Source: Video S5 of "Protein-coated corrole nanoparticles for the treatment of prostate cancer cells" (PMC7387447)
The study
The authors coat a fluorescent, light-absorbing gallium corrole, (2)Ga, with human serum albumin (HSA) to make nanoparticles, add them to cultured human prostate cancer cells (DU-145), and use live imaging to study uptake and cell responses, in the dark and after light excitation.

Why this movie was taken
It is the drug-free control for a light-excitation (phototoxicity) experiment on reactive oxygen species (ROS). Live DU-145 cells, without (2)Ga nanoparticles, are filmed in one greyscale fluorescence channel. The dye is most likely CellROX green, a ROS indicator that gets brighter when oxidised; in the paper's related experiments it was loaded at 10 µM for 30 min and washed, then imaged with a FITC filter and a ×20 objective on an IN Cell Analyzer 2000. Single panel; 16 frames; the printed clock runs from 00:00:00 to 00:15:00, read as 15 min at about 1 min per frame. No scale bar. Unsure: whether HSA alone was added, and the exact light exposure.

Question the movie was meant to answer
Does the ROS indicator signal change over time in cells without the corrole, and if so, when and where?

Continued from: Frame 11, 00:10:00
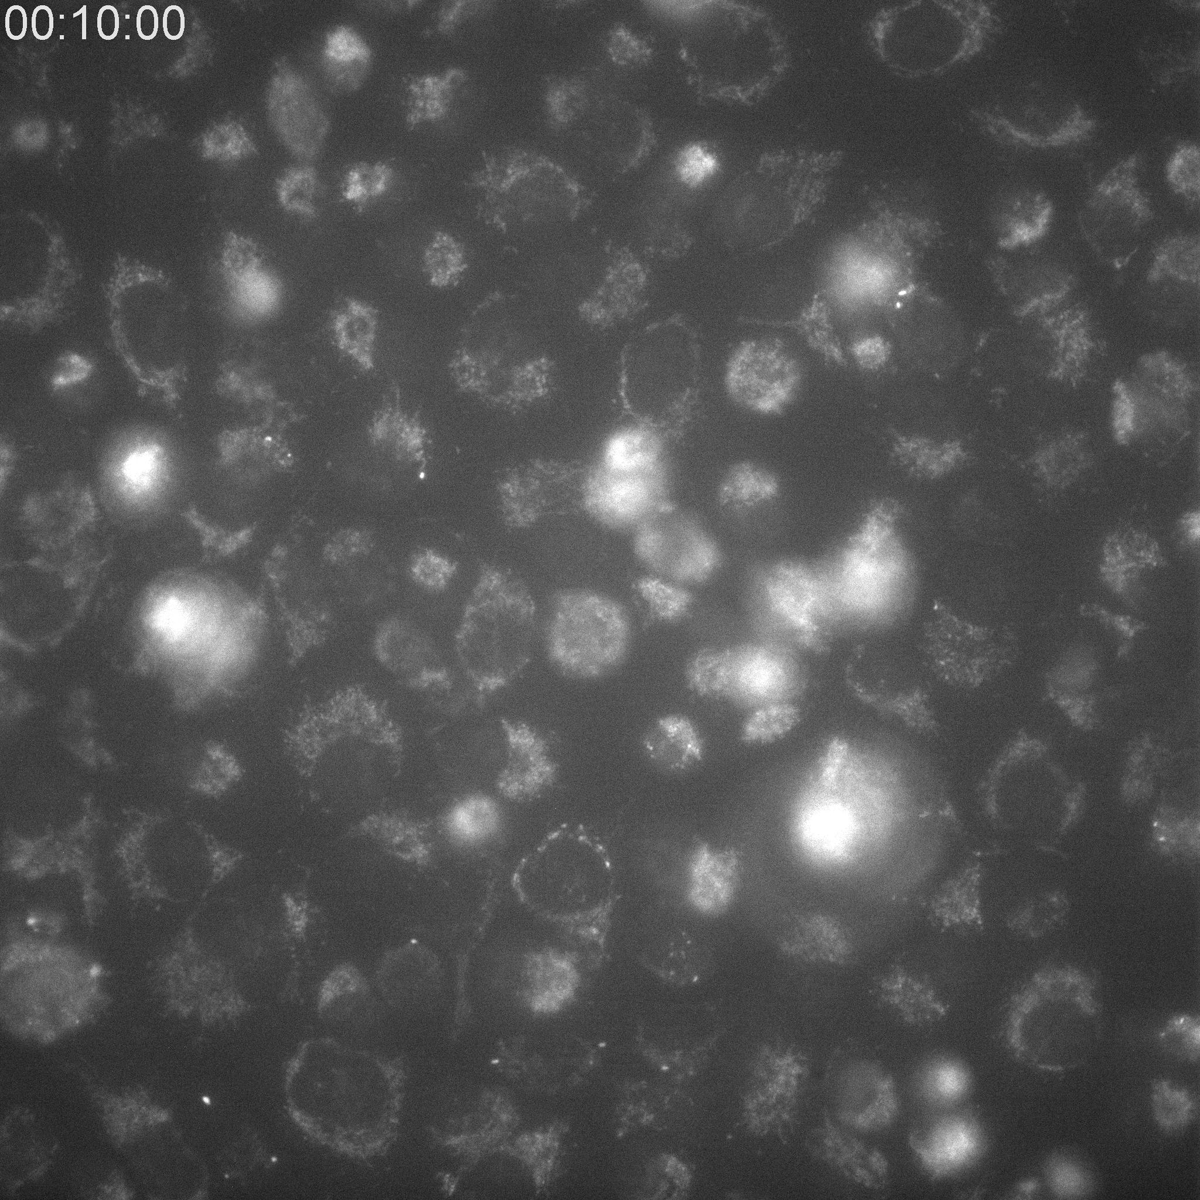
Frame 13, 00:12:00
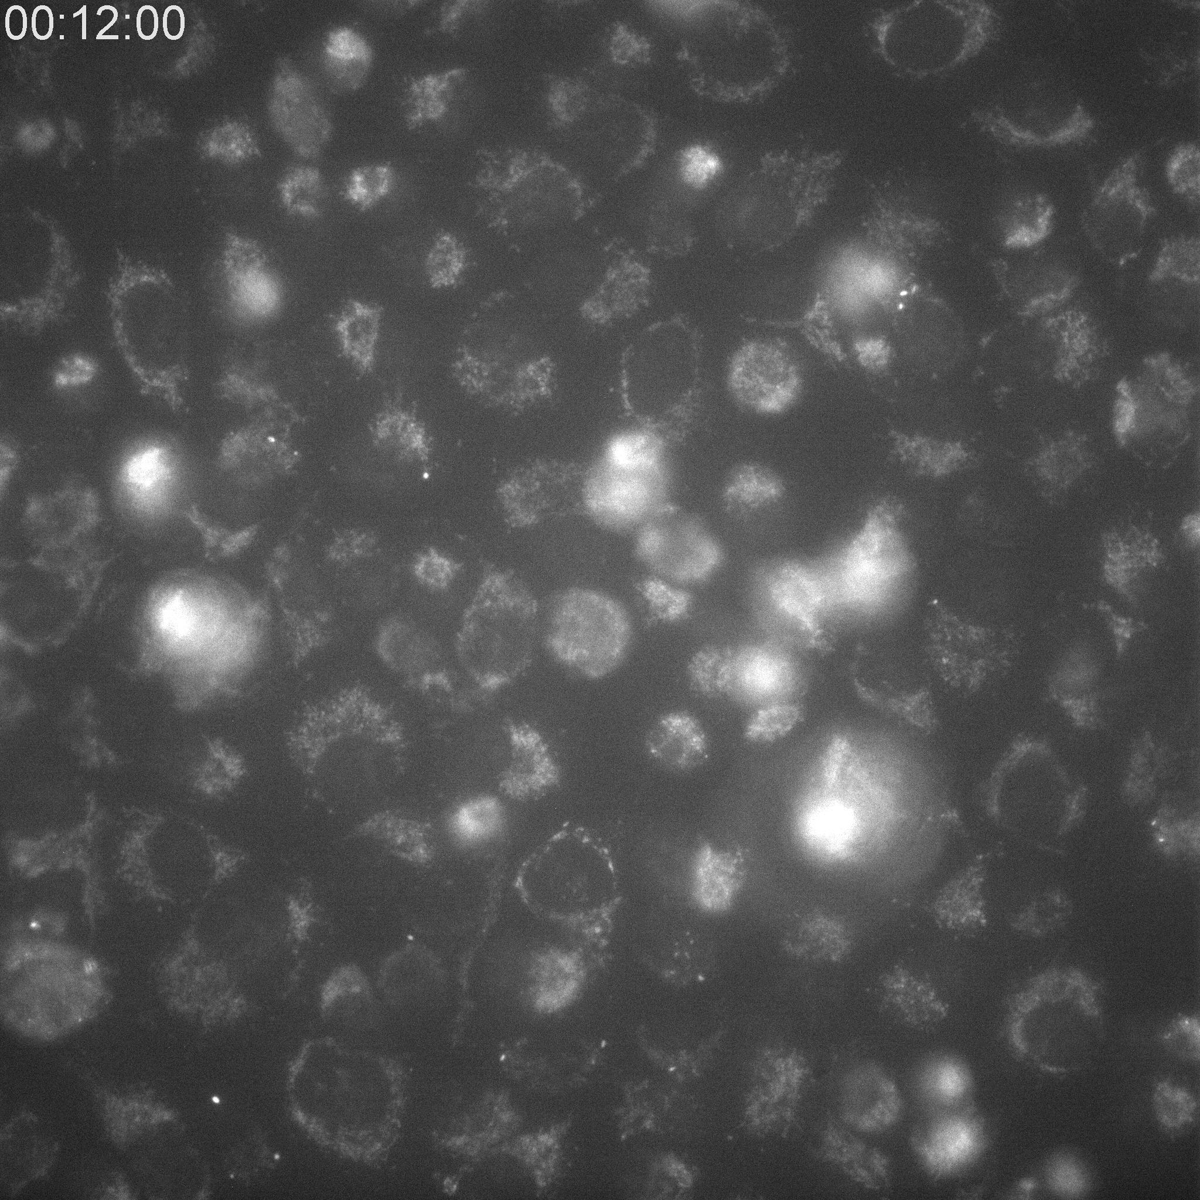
The attached DU-145 cells stay in oxidative balance at twelve minutes. Their perinuclear mitochondria hold about the same signal and flat-cell nuclei remain dark, so neither metabolism nor light without the corrole has produced a visible shared ROS rise.

Organelles continue to rearrange inside individual cells. The small rounded cell of the central cluster keeps its crescent on the same side, but the crescent is fainter, the cell's signal being about a fifth below its starting level, and dim strands now extend around the darker middle. Transport along microtubules or slow rolling could move the organelles; defocus or bleaching could explain the fading, which flat neighbours do not share. In the flat cell with the beaded ring, the upper arc thins a little further between its puncta. No spread to neighbours is seen, which argues against a general mitochondrial stress response.

In the large bright cell on the far side of the field, the core breaks into granular patches at 11:00 and is compact again a minute later, while the two-lobed cell's lower lobe looks more diffuse. So quick a reversal fits tilting or a focus change in thick, loosely attached cells better than altered oxidation, though dye redistribution remains possible in the lobe.

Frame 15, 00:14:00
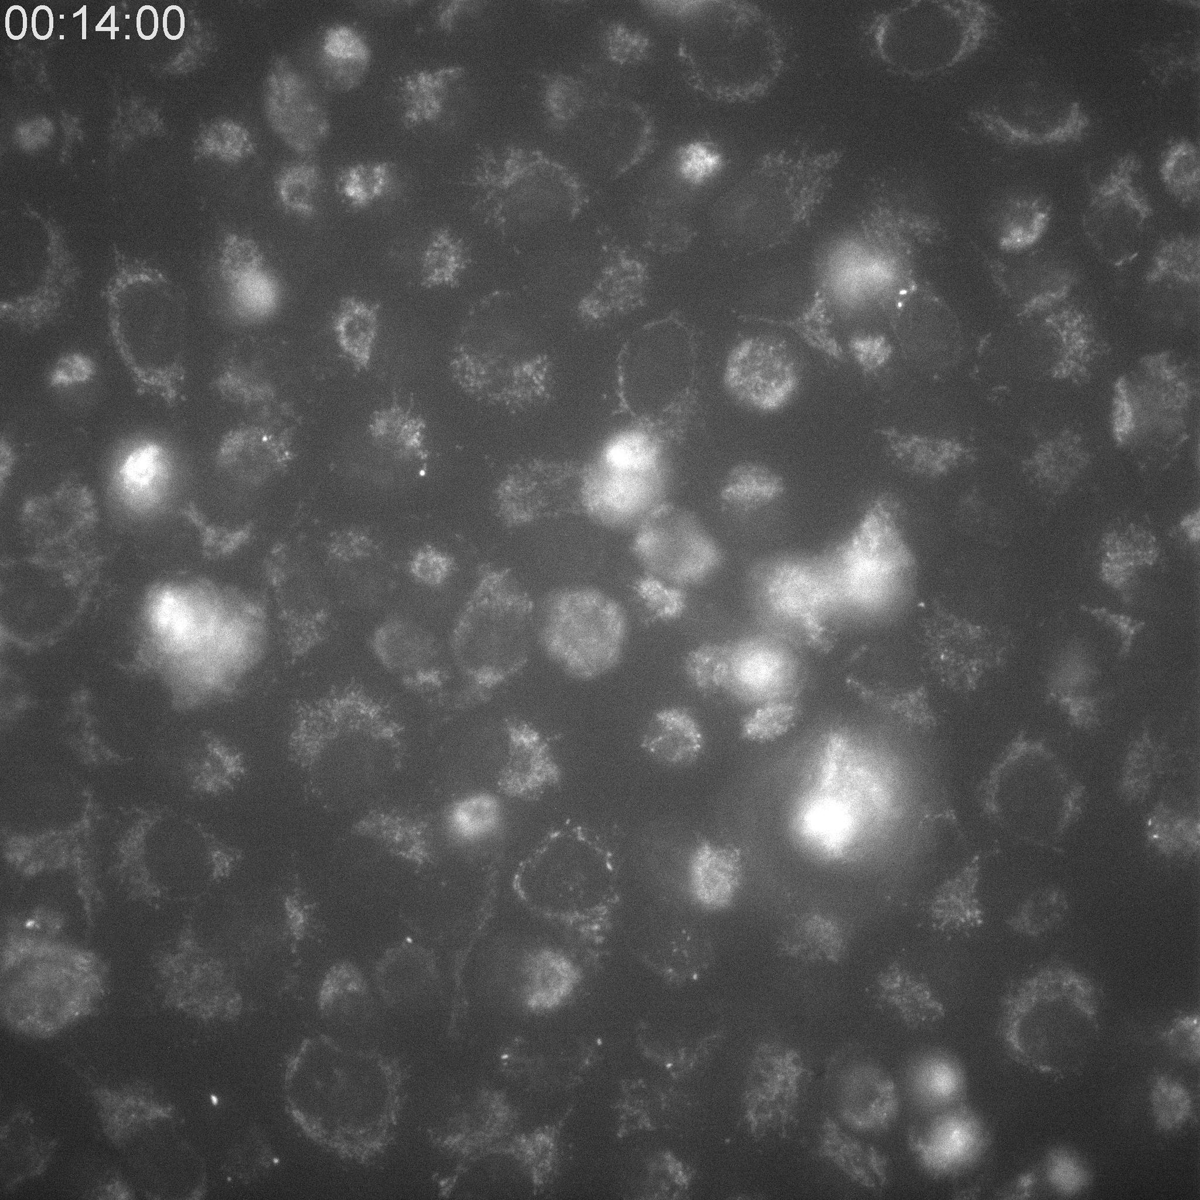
The attached DU-145 cells remain in oxidative balance at fourteen minutes. Their perinuclear mitochondria hold about the same signal and flat-cell nuclei stay dark, so resting metabolism and light without the corrole still produce no visible shared ROS rise, although bleaching could mask a slow one.

In the large bright rounded cell on the far side of the field, the compact core breaks up again into a granular, lobed glow, mostly in the last minute. Movement or a focus change in this thick cell probably explains it, as its core broke up and recovered once before; dye spreading out of a compartment is possible, but no neighbour does the same. Beside the brightest cell's shrinking saturated core, the adjoining body keeps brightening and gains texture, as a cell coming into focus would.

In the central bright pair, the left-hand cell's granular mitochondrial texture blurs slightly without its compact glow returning, which fits a small focus shift. The small rounded cell's crescent stays on its upper side and remains dim, with strands around the darker middle. The flat cell's beaded ring persists without spreading to neighbours.

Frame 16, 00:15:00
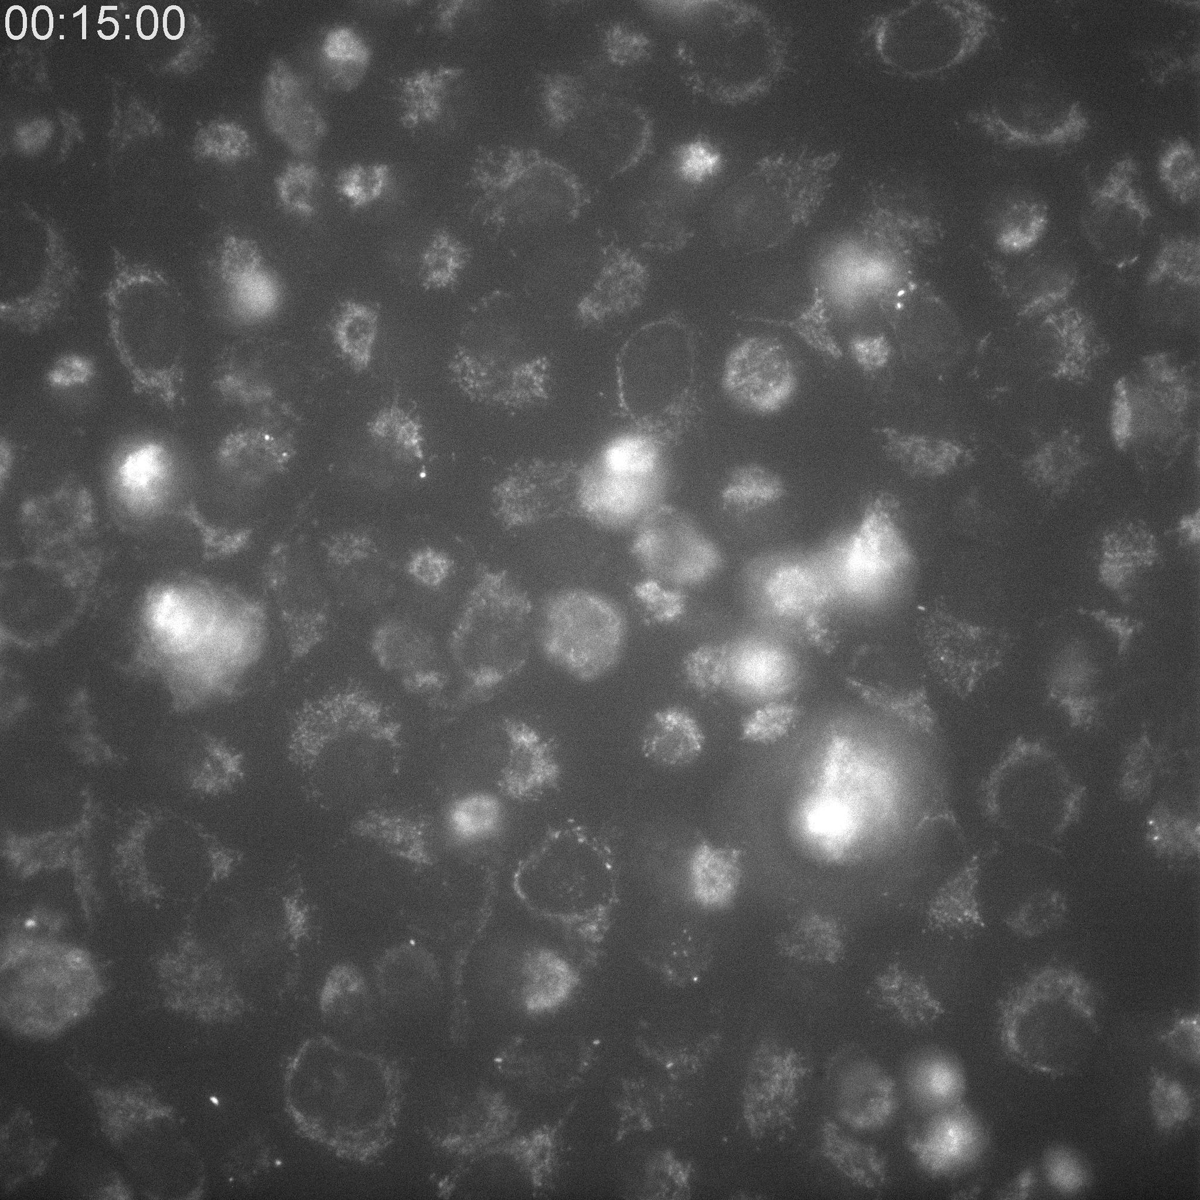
The attached DU-145 cells finish the 15 minutes as they began, in apparent oxidative balance. Their perinuclear mitochondrial networks show no clear shared brightening in the last minute and remain within a few percent of their starting signal, flat-cell nuclei remain dark, and the beaded ring stays limited to its cell. Antioxidant defences probably match resting ROS production, and without the corrole neither metabolism nor this light visibly overwhelms them. A slow rise masked by bleaching still cannot be excluded.

The small remaining changes are again local. In the central bright pair, the left-hand cell looks slightly more compact and rounder, and its right-hand partner regains a bright core. The textured body beside the brightest cell brightens further while that cell's saturated core persists, though smaller than in the first minutes. Shifting of thick, loosely attached cells or slight refocusing probably explains these, as bright patches have come and gone there throughout. The small rounded cell keeps its dim crescent mainly along its upper side.

As a control, this makes a large, shared signal rise in corrole-treated cells, if seen under matched light, hard to attribute to illumination alone.

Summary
DU-145 mitochondria leak electrons to oxygen, and antioxidant enzymes and glutathione normally remove the resulting ROS. Oxidised indicator, probably CellROX green, marks mainly perinuclear mitochondria here. From 00:00 to 15:00 the attached cells keep these networks at about the same brightness, ending within a few percent of the start, and their nuclei stay dark, consistent with ROS production and removal remaining balanced.

Changes stay within individual cells, and near-saturated cores mostly shrink: the saturated part of the field halves. A bright central cell begins to resolve into two lobes by 02:00, with the cleft deepest at 04:00 to 05:00. In the neighbouring bright pair, the left-hand cell loses its compact core between 05:00 and 08:00. A small rounded cell carries a crescent of organelles from the first frame; it stays on the same side while the cell's signal falls by about a quarter. Beside the brightest cell, a broad faint glow moves across by 04:00, and a smaller, textured body then brightens there until 15:00, as if a floating cell were settling toward focus. Movement and focus probably explain most of these changes, because flat neighbours do not change with them.

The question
Largely answered for a big effect. Without corrole, the indicator shows no shared rise over 15 minutes, in either the mitochondria or the nuclei of flat cells. Local brightening does occur, mainly beside the brightest cell from 08:00 to 15:00, but movement or focus can explain it.

A rise can be seen in this kind of recording. In the paper's companion phototoxicity movie with nanoparticles, cells start with the same mitochondrial pattern, flat-cell nuclei fill from the first minutes, and about a third of the field saturates by 11:00. The contrast argues against a large, general response to light alone, if the exposures matched. It cannot exclude a small or slow rise, which bleaching could mask, and saturated cells cannot report a further gain.

Dye identity remains a limit. CellROX Green is known to fluoresce on nuclear and mitochondrial DNA [PMC13407569], and the paper's CellROX movie shows labelled nuclei from its first frame, unlike this one.

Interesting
First, one flat cell carries a beaded perinuclear ring. Beads are already present at 00:00, but the upper arc also grows patchier: its brightly labelled share falls from about two-thirds to under half by 12:00. The beads could be short mitochondria or lysosomes, and the thinning could be organelle movement or focus; confidence is low. Co-staining with TOMM20 and LAMP1, in confocal stacks, would tell.

Second, the small rounded cell dims while its flat neighbours do not. I am confident of the fading and of the lasting crescent, but not whether the cell rolls, leaves focus or bleaches. Confocal stacks with a mitochondrial marker, with and without nocodazole, and a reduced-exposure run could separate these.

Third, rounded cells are consistently far brighter than flat ones. They may be stressed, dying or mitotic, or simply thicker. The difference is clear, but its cause is uncertain. Annexin V, phospho-histone H3 and a ROS-insensitive volume dye, with confocal ratio imaging, would test whether their oxidation per volume is truly higher and whether they should be analysed separately.

